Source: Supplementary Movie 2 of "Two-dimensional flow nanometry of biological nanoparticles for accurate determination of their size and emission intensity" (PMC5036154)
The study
The authors link nanoparticles (gold particles or lipid vesicles) to a fluid supported lipid bilayer on the floor of a microfluidic channel, pass liquid through the channel, track single particles by microscopy, and test whether the tracks can be used to measure particle size and intensity.

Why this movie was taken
It is a representative example of the vesicle recordings. No cells are present. The vesicles are synthetic, under 100 nm across, made of POPC with 2 or 3 mol% rhodamine-labelled lipid (which of the two batches is not stated), and held to the bilayer by cholesterol-anchored DNA tethers. Imaging is total internal reflection fluorescence (TIRF), which shows fluorescence close to the surface; bright signal is rhodamine in vesicles, and the bilayer itself carries no dye. Single panel, greyscale. Channel flow 5 µl/min; flow direction in the image is not stated. Recorded at 5 frames per second; the file has 1000 frames but only about 500 distinct ones, so some are repeats. Field of view 64.3 × 50.7 µm (about 0.22 µm per pixel). No printed clock.

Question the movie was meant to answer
How do single tethered vesicles move, and how does their brightness behave over time, while liquid flows through the channel?

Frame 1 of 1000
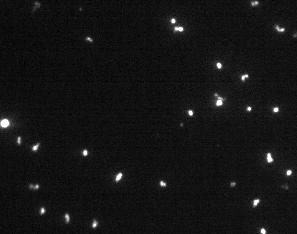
Each bright spot is probably a single POPC vesicle, or occasionally a few close together, held to a fluid supported bilayer by cholesterol-anchored DNA. The cholesterol sits among the bilayer's mobile lipids, so a tethered vesicle can wander in two dimensions while staying close enough to the floor to be lit by the evanescent field. Its diffusion is limited by drag on the anchors within the membrane and, in later work on vesicles held by one or two such tethers, also appreciably by drag on the vesicle body [PMC8517973]. Flowing liquid pushes on that body with a force that grows with its size. Dividing directed drift by mobility gives this force, and so hydrodynamic size, whatever the number of tethers; rhodamine brightness should report the amount of labelled membrane, roughly the surface area.

About thirty vesicles are scattered sparsely over the dark, undyed bilayer, mostly far enough apart to track singly. Their brightness varies widely, from barely visible to one very bright particle at the edge, suggesting a mixed population in size or dye content. The spots' widths reflect diffraction and display saturation, not vesicle diameter. Many are elongated, bent or doubled in differing directions, probably because mobile vesicles moved during the exposure, though close neighbours or small clusters could look the same. One frame cannot yet establish drift, flow direction or bleaching.

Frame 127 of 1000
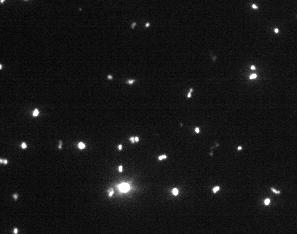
Flow is now carrying the tethered vesicles across the bilayer, with diffusion superimposed. The very bright vesicle first seen at the left edge crosses about 50 µm rightward by frame 64 while changing much less sideways, so net channel flow is left to right. Its speed is about 8 µm/s, since each recorded image occupies two file frames and ten file frames therefore span one second. Hydrodynamic shear probably pulls each vesicle while its cholesterol anchors slide through the fluid membrane, and Brownian motion bends the path.

Two faint particles, and two fainter ones within about 10 µm of the central one, stay put from the first frame to the current one, which rules out stage drift; they may be pinned at bilayer defects. The central pinned particle has already lost about a quarter of its signal, a first sign of bleaching. Other bright vesicles travel rightward and new ones keep appearing, so total fluorescence cannot report it.

The exceptionally bright particle now near the lower centre is a newcomer: it came in over the upstream edge about 1.6 s ago and has covered some 26 µm, roughly 16 µm/s, about twice the speed of the first bright vesicle. It is probably a large vesicle or a cluster.

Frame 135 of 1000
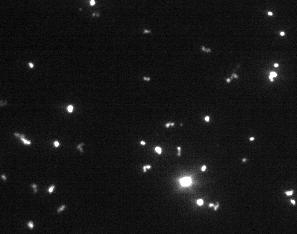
The flow is sorting vesicles by how strongly each couples to liquid and membrane, while random motion still disrupts individual paths. The brightest particle advances about 13 µm downstream in nearly even steps, roughly 17 µm/s, as fast as when it entered. Its steadiness probably means that shear force outweighs its diffusion.

A less bright vesicle behind it travels farther, about 17 µm, whereas another bright one moves only about 5 µm. Brightness alone therefore does not set speed; tether number may add membrane drag, though this movie cannot count tethers. One vesicle near mid-field even steps upstream before drifting forward, as Brownian motion allows.

Toward the downstream side, two vesicles draw together into one spot and then separate, indicating unresolved proximity rather than fusion. The two faint pinned particles remain fixed. The brightest spot is saturated, so its steady appearance cannot exclude modest bleaching.

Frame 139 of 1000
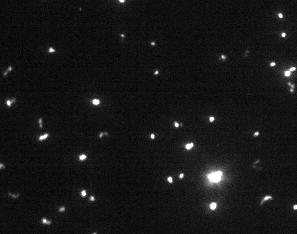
Shear keeps pulling the larger vesicles steadily downstream, while thermal motion dominates the fainter ones. The brightest particle advances about 6.4 µm in two nearly equal steps and catches a slower vesicle ahead, which now shows as a bulge on its downstream flank. This is unresolved overlap; contact, let alone fusion, cannot be inferred.

Two other bright vesicles cover roughly 5.5–6.5 µm, but the one beside the brightest covers only about 3 µm, again in even steps. It has drifted at only about 6 µm/s ever since it entered, although it wanders at least as freely as the brightest particle (about 1.0 against 0.5 µm²/s, the latter from few steps). Extra tethers would slow both drift and diffusion, so its slowness fits weaker shear on a smaller body better than heavier anchoring.

A dim vesicle in the upper field moves farther across the flow than along it. Another, on the downstream side, changes from a compact spot to a faint, broken streak, probably because rapid diffusion spread its rhodamine light during the exposure. Such dimming need not mean bleaching or dye loss. One vesicle overlaps a pinned particle and then reappears just upstream, with the pinned particle still in place.

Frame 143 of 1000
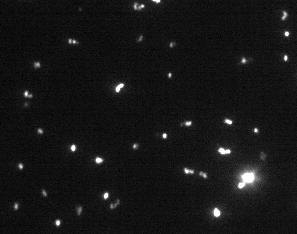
The fast and slow vesicles keep separating under the same flow, which settles the earlier overlap. The brightest particle advances about 7 µm downstream in two nearly equal steps. The slower vesicle that bulged from its downstream flank covers roughly 4–5 µm and now emerges as a separate spot behind it. The pair therefore probably passed without fusing or sticking.

A dimmer vesicle nearby matches or slightly exceeds the brightest one's advance, again arguing that anchor drag as well as size sets speed. The slow vesicle beside the brightest now gains under 1 µm, first slipping slightly upstream. Its earlier even steps were thus not a stable trait, and thermal motion contributes substantially. Near the downstream side, another vesicle moves forward and returns, with almost no net downstream gain.

Several compact vesicles become doubled or bent within one step, some along their own paths. This favours motion during exposure over stable clusters; the accompanying intensity changes do not demonstrate bleaching.

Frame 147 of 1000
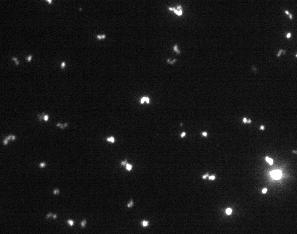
The vesicles keep responding unequally to the same flow, and a dimmer one clearly outruns the brightest. The brightest particle advances about 6 µm downstream in two similar steps, while this dimmer neighbour covers nearly 10 µm and draws almost level. The lead is lasting: since frame 127 the dimmer vesicle has averaged about 20 µm/s against 17. It also wanders more from step to step (about 1.9 against 0.7 µm²/s, from ten steps), as expected if fewer tethers give it less membrane drag while the brightest particle feels the stronger push. The slower vesicle at the brightest particle's upstream flank gains about 5 µm and stands clear of it, supporting passage without fusion or sticking.

Another bright vesicle nearby gains only about 2.6 µm, and a compact one near the downstream edge barely moves, perhaps through heavier anchoring or a brief thermal setback. A mid-field vesicle travels about 5.5 µm as its image changes from bent to compact to arched, again probably motion during the exposure. A vesicle leaving the central pinned particle uncovers it in place, with about a quarter of its initial light now lost, which points to gradual bleaching.

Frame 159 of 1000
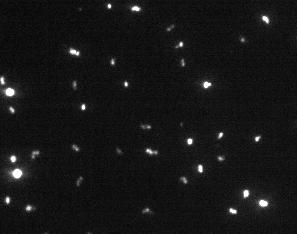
The channel flow is replacing the vesicle population along the bilayer. The brightest particle and its dimmer neighbour both reach the downstream edge and leave, while two other very bright particles enter upstream with smaller vesicles nearby.

One newcomer gains only about 3 µm over the last two steps, while the less bright mid-field vesicle gains about 5 µm. High brightness therefore does not guarantee speed, and extra anchors are one possible brake. Over the whole interval that mid-field vesicle covers about 13 µm in fairly even steps, whereas the bright one near the lower downstream corner gains about 7.5 µm, nearly stalling before it moves on. Such uneven progress is compatible with thermal motion or changing membrane drag.

Two moderately bright vesicles spread from about 5 to 8 µm apart, as expected for unequal drift plus diffusion. Another close pair separates, overlaps and ends as one elongated spot; this could simply be unresolved proximity and does not show fusion. The pinned particles have not moved.

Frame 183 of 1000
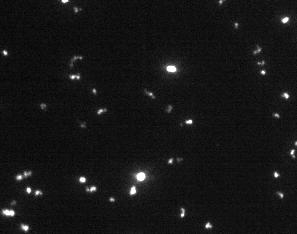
The two brightest vesicles are now swept steadily downstream, but at unequal rates. The upper one covers about 35 µm and the lower one about 27 µm, roughly 15 and 11 µm/s, so shear clearly outweighs diffusion for them. The lower one strays less than 1 µm net across the flow and the upper one about 5 µm. Step by step the upper one diffuses nearly three times as freely (about 1.4 against 0.5 µm²/s). Its lead therefore fits lower drag, probably from fewer tethers or a smaller body; dividing drift by mobility suggests that the slower, lower vesicle feels the larger push.

A compact, less bright vesicle that entered beside the lower one probably covers only about 15 µm and falls well behind. Another bright vesicle apparently overtakes it and reaches the lower particle's flank, although their close approach leaves identities uncertain. The mid-field vesicle followed earlier keeps even steps of 5–6 µm before leaving, so moderate brightness does not preclude fast, regular transport.

The central pinned particle stays fixed as mobile vesicles pass. Neither bright vesicle visibly fades, but saturation could hide bleaching.

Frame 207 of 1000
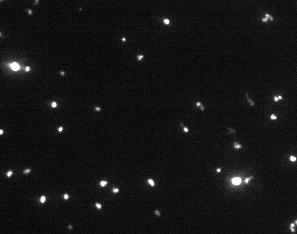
The two brightest vesicles keep their ranking, so their speed difference is lasting rather than thermal chance. By the time the upper one reaches the downstream edge it has gained about 25 µm, against about 17 µm for the lower one. The lower one shifts only about 1 µm across the flow, and its random steps stay smaller, so greater drag rather than weaker shear probably holds it back.

Less bright signals can still move faster. The fastest yet is a bright, many-lobed signal near the lower border. It crosses about 53 µm in 1.6 s, near 33 µm/s, in steps of roughly 5–9 µm, changing from a cluster of lobes to a bent streak and then apparently to separate spots. It is probably a lightly anchored cluster or a few vesicles travelling together. Another vesicle, probably the one that overlapped the lower particle, reappears ahead of it and then gains about 23 µm while that particle gains about 14 µm, again suggesting passage without fusion. A moderately bright mid-field vesicle instead takes uneven steps of about 1–5 µm, as thermal motion would produce.

Another very bright vesicle enters upstream with a smaller one just ahead. Pinned particles stay fixed.

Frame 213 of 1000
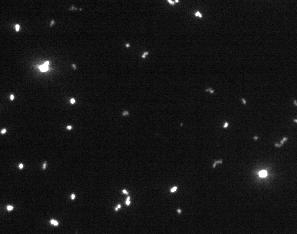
Flow keeps carrying the brightest vesicles steadily, while thermal motion shuffles the smaller signals around them. The large upstream newcomer advances about 6.3 µm and the lower bright particle about 5.7 µm, roughly 10 µm/s each. A less bright vesicle ahead of the lower particle pulls away at about twice its pace before apparently leaving downstream, again pointing to anchor drag as well as size.

The newcomer's smaller companion lags and slips across the flow, ending probably as the bulge on its flank. This is overlap so far, not evidence of fusion. In the lower field, two other vesicles meet in one unresolved spot and then appear as two again, although which is which is uncertain.

A moderately bright vesicle nearer the upstream side advances twice and then stalls, and two dimmer ones above mid-field gain only about 1 µm net, slipping back slightly at the end. The central pinned particle is uncovered in place. It has lost about a third of its first-frame signal, so bleaching is under way, although passing vesicles stay too briefly to show it.

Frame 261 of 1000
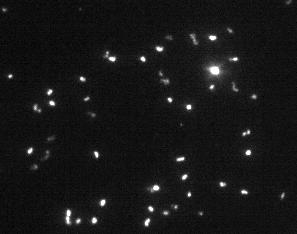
The flow carries the brightest vesicle about 37 µm downstream, near 8 µm/s, with random motion still visible in its path. Its single steps range from a slight upstream slip to about 2.6 µm forward, the scatter expected from a diffusion coefficient near 0.8 µm²/s. It wanders up to 3 µm across the flow and returns to within 1 µm of its starting line. Its drift therefore dominates without being as regular as the earlier even steps suggested.

The smaller companion on its flank separates and trails it, so their overlap was not fusion. Other small vesicles later meet its flanks, and spots then lie separately around it. A moderately bright vesicle that started about 6 µm ahead is probably overtaken, consistent with weaker shear force or heavier anchor drag.

The other very bright vesicle has left downstream. Many more vesicles now populate the bilayer because arrivals exceed departures, so total fluorescence cannot measure bleaching. The pinned particles stay fixed, and the central one keeps fading.

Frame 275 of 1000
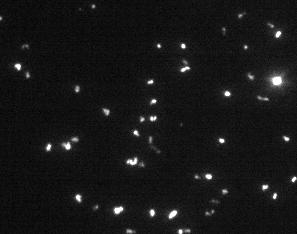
The largest signals keep drifting downstream at a range of speeds that brightness and chance together blur. The brightest vesicle advances about 13.6 µm, nearly 10 µm/s, and a much less bright one above it about 14 µm; over 1.4 s diffusion alone could account for so small a difference. A compact vesicle just upstream of the brightest covers only about 8 µm, a lag too large to blame comfortably on diffusion. A smaller body, and so a weaker push, or more tethers could explain it.

The brightest moves in fairly even steps of about 1.6–2.2 µm per recorded image, and the other vesicles do not surge together, so there is no sign of a pulse in the flow.

Beside the brightest, a small vesicle, probably the same one throughout, appears as a bar, then a compact spot, then a dim streak. Recovery of its peak brightness favours motion during exposure over bleaching. The pinned particles remain fixed.

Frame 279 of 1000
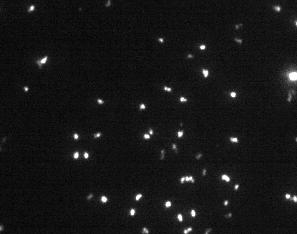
Flow keeps moving every well-tracked vesicle downstream, with the brightest now reaching the downstream edge. It gains about 3.4 µm in two nearly equal steps. A dimmer vesicle below mid-field covers slightly more, two above mid-field about 4.2 µm each, and one lobed signal possibly about 12 µm, though that long jump leaves its identity uncertain. Over this 0.4 s a typical vesicle diffuses by about 1 µm along the flow, so leads of under a micrometre say nothing about tethers or size. The compact vesicle just upstream of the brightest gains about 1 µm and then almost stalls, so its lag is growing.

Not all lobed signals are motion during exposure: on the upstream side, one probably held two unresolved vesicles, because three spots become four mobile ones. Near the lower downstream edge, two vesicles close to touching spots and then separate, again showing passing proximity without fusion. The central pinned particle remains fixed as a mobile vesicle comes close beside it.

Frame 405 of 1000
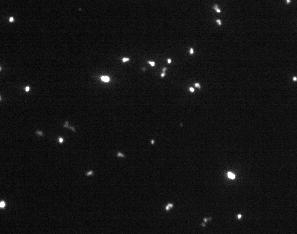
Flow has now cleared much of the crowd, reversing the earlier build-up: mobile vesicles fall from roughly 50 to 30. The drop is gradual, and the brightest particle leaves downstream early on. Arrivals no longer match departures, probably because supply from upstream is uneven; tether release could contribute but cannot be seen here. Bleaching is a poor explanation, since many remaining vesicles are bright, including some well downstream.

Very bright newcomers enter. One appears at the lower upstream edge near frame 379 and can be followed to the lower downstream field, about 49 µm in 2.6 s or near 19 µm/s, drifting little across the flow. A second enters about a second later in the upper field and moves at roughly 14 µm/s.

Dim vesicles still smear into streaks or forks while others stay compact, as expected if small or lightly anchored vesicles diffuse faster during exposure. The pinned particles remain in place but have dimmed steadily: the central one keeps about half its first-frame light and the upper one about 60%. Since the dark background is unchanged and fresh arrivals are as bright as before, slow bleaching under constant illumination explains this best.

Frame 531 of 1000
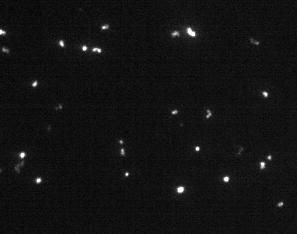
Flow keeps replacing the vesicles, and their number now rises and falls again: roughly 28 mobile signals increase to nearly 40, drop to the low 20s, then recover to near 29. Before the low point, the upstream third becomes sparse while many vesicles remain farther downstream, and the recovery includes about a dozen vesicles in that same upstream third. This strengthens the earlier view that uneven supply sets the count, since bleaching or tether release alone would not produce the rebound.

An exceptionally bright newcomer enters near frame 433 and travels about 37 µm downstream in 2.4 s, near 16 µm/s, shifting only about 2 µm across the flow. Its broad, unsaturated glow grows slightly as it crosses, so there is no obvious dye loss on the way. Several other very bright signals cross and leave. The pinned particles remain in place, the central one now at a little over 40% of its first-frame light and the upper one near half, in keeping with slow bleaching.

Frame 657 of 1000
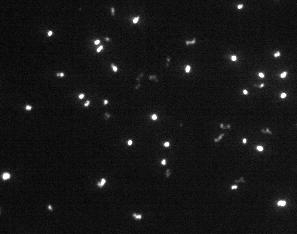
Flow brings in another dense group of vesicles, led in brightness by an exceptional newcomer that shear drives almost straight downstream. It crosses about 59 µm in 5.4 s, near 11 µm/s, straying less than 3 µm across the flow. A second bright vesicle, lower in the field, covers about 60 µm in 8.8 s, near 7 µm/s. The brighter particle is faster even though its random steps are much smaller (about 0.3 against 1.2 µm²/s). Lighter anchoring therefore cannot explain its lead; it must feel a several-fold larger push, as expected of a large vesicle or cluster, perhaps held by more tethers.

Mobile signals increase from about 27 to about 45, then ease to roughly 40 as the upstream third thins, again favouring uneven supply over bleaching. The lower bright vesicle shows no obvious fading, although saturation could hide some. The pinned particles stay in place and keep dimming, to roughly 40% of their first-frame light.

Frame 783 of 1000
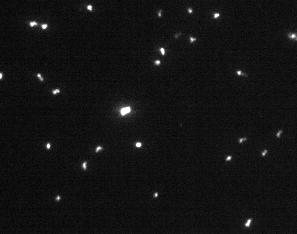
Flow has carried away the dense group and brought in a thinner stretch of vesicles. Mobile signals fall from roughly 40 to 30, recover slightly, then settle near 27. The partial recovery again points to uneven supply from upstream, since bleaching would not add signals.

An exceptional newcomer now lies about 27 µm from the upstream edge. It came in only 1.4 s ago and has advanced in every step, averaging about 19 µm/s, faster than the exceptional particle of the previous interval. Its strong rhodamine glow fits a large vesicle or a cluster exposed to more shear, and its speed suggests lighter anchoring than that earlier particle.

Tight groups of two to four vesicles come and go, but fast transport leaves their identities uncertain and gives no evidence of fusion. Vesicles now in the downstream third are mostly modest in brightness; chance or size sorting could explain this, whereas bleaching should remove little during so short a crossing. The central pinned particle stays in place at about a third of its first-frame light, and the upper one is faint beside a brighter vesicle but still there.

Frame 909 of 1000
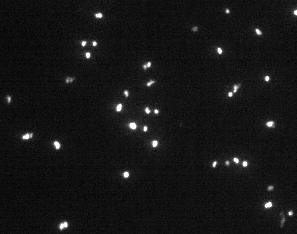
Flow again empties and then refills this stretch of bilayer. Mobile vesicles dip from about 27 to 20, then climb to roughly 37. Partway through the rise they crowd the upstream half while the upper downstream area is nearly bare, so the refill travels with the flow. This is strong support for uneven upstream supply over bleaching. A smaller dip and recovery follow.

The exceptional particle seen last time leaves downstream. Two more enter and cross most of the field at about 17 and 16 µm/s, straying only 3–5 µm across the flow. Such similar, fast transport suggests that shear dominates diffusion for the brightest class, presumably large vesicles or clusters. Both keep a strong rhodamine glow, which if anything grows on the way downstream.

Many bright vesicles now reach the downstream third, weakening the idea that bleaching or sorting leaves it dim. The pinned particles stay in place at about a third of their first-frame light; they have been lit throughout, whereas each mobile vesicle is exposed for only seconds.

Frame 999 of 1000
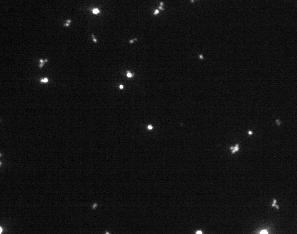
Flow carries the crowd away faster than it is replaced: mobile signals fall from about 37 to the mid-20s, with a small rebound on the way. That unsteady decline again fits uneven supply, although tether release cannot be excluded.

One exceptionally bright particle enters in the upper field and crosses about 57 µm in a little over 4 s, near 13 µm/s. It wanders only 1–2 µm across the flow, as expected if shear on a large vesicle or cluster dominates its diffusion. It keeps a strong glow throughout. Moves along the lower border are too clipped to assign.

Faint, forked signals already appear close to the upstream edge, so their dimness need not come from bleaching within the field; a small, rapidly diffusing vesicle would look similar. Both pinned particles remain in place to the end, at only about 30% of their first-frame light, while newly arriving vesicles are as bright as early ones. The movie thus shows shear-driven drift with superimposed diffusion, no demonstrable fusion, and slow bleaching that is plain in particles lit throughout but negligible in vesicles that cross within seconds.

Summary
Cholesterol-anchored DNA holds labelled vesicles to a fluid bilayer. Shear pushes the vesicle body downstream, while the anchors sliding among the lipids provide drag and let it diffuse. Dividing drift by mobility gives the push and so the size, and rhodamine reports labelled membrane. Each recorded image fills two file frames, so the movie spans about 100 s.

At frame 1, about thirty vesicles of very unequal brightness lay on the bilayer. By frame 64 the brightest had moved about 50 µm, showing flow from left to right. Typical vesicles drifted at about 5–9 µm/s while diffusing at roughly 1 µm²/s; the brightest moved fairly straight at 6–20 µm/s, and one lobed group near frame 190 reached about 33 µm/s. Some dim vesicles outran bright ones, as at frame 147. Overlapping vesicles repeatedly separated, and no fusion was demonstrated. The mobile population reached about 50 near frame 279, then fell and refilled several times, ending in the mid-20s at frame 999. Four faint particles, two of them clearly visible throughout, stayed pinned and faded to less than half.

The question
The movie answers the motion part clearly: tethered vesicles drift downstream with diffusion superimposed. Frames 1–147 show the drift, unequal speeds and random sideways or backward steps; later bright particles can be followed across the whole field. Vesicles of matched brightness drifted slightly slower, near 6 µm/s, in the first 8 s than later, so the flow may not have been quite constant.

It answers most of the brightness part. Mobile vesicles do not fade measurably while they cross, and arrivals are as bright at the end as at the start. The glow around the brightest even grows somewhat downstream, as does the background, probably because illumination is stronger there; this could mask a loss of several per cent. Dim vesicles fluctuate as they change from compact spots to streaks: their peaks vary by about a quarter but their total light by under a tenth, as expected from motion during the exposure. The clearest pinned particles lost about 70% of their light smoothly over the movie, or 1–2% per second at first. Because new arrivals do not dim, this is slow bleaching, not drifting focus or laser power. Saturation still limits intensity measurements of bright vesicles.

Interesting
First, brightness predicts speed on average but not singly. Median speed rises from about 5 µm/s in the dimmest quarter of tracked vesicles to about 13 µm/s in the brightest tenth, yet a dim vesicle outruns the brightest at frame 147. Diffusion helps explain the exceptions: that dim vesicle wandered more, and of the two bright ones at frame 183 the slower wandered less, as expected if tether number alters drag. In later work with similar vesicles, drift and diffusion separated one-tether from two-tether populations [PMC8517973]. I am confident of the trend and moderately confident of the cause, as most tracks are short. Varying DNA density would test it.

Second, the pinned particles fade smoothly without one-step losses, so they probably carry many dyes. They could be vesicles caught at bilayer defects. I am sure of the immobility and fading, less sure of what they are. Traces at different laser powers, and bilayer recovery after photobleaching around these sites, would help.

Third, vesicle density rises and falls in waves that travel with the flow: the count in the downstream third follows that in the upstream third by about 5 s over 43 µm, near 8 µm/s, which is the vesicles' own drift speed. Uneven upstream supply is therefore the main cause; some tether release cannot be excluded. Imaging farther upstream would show where the waves begin.

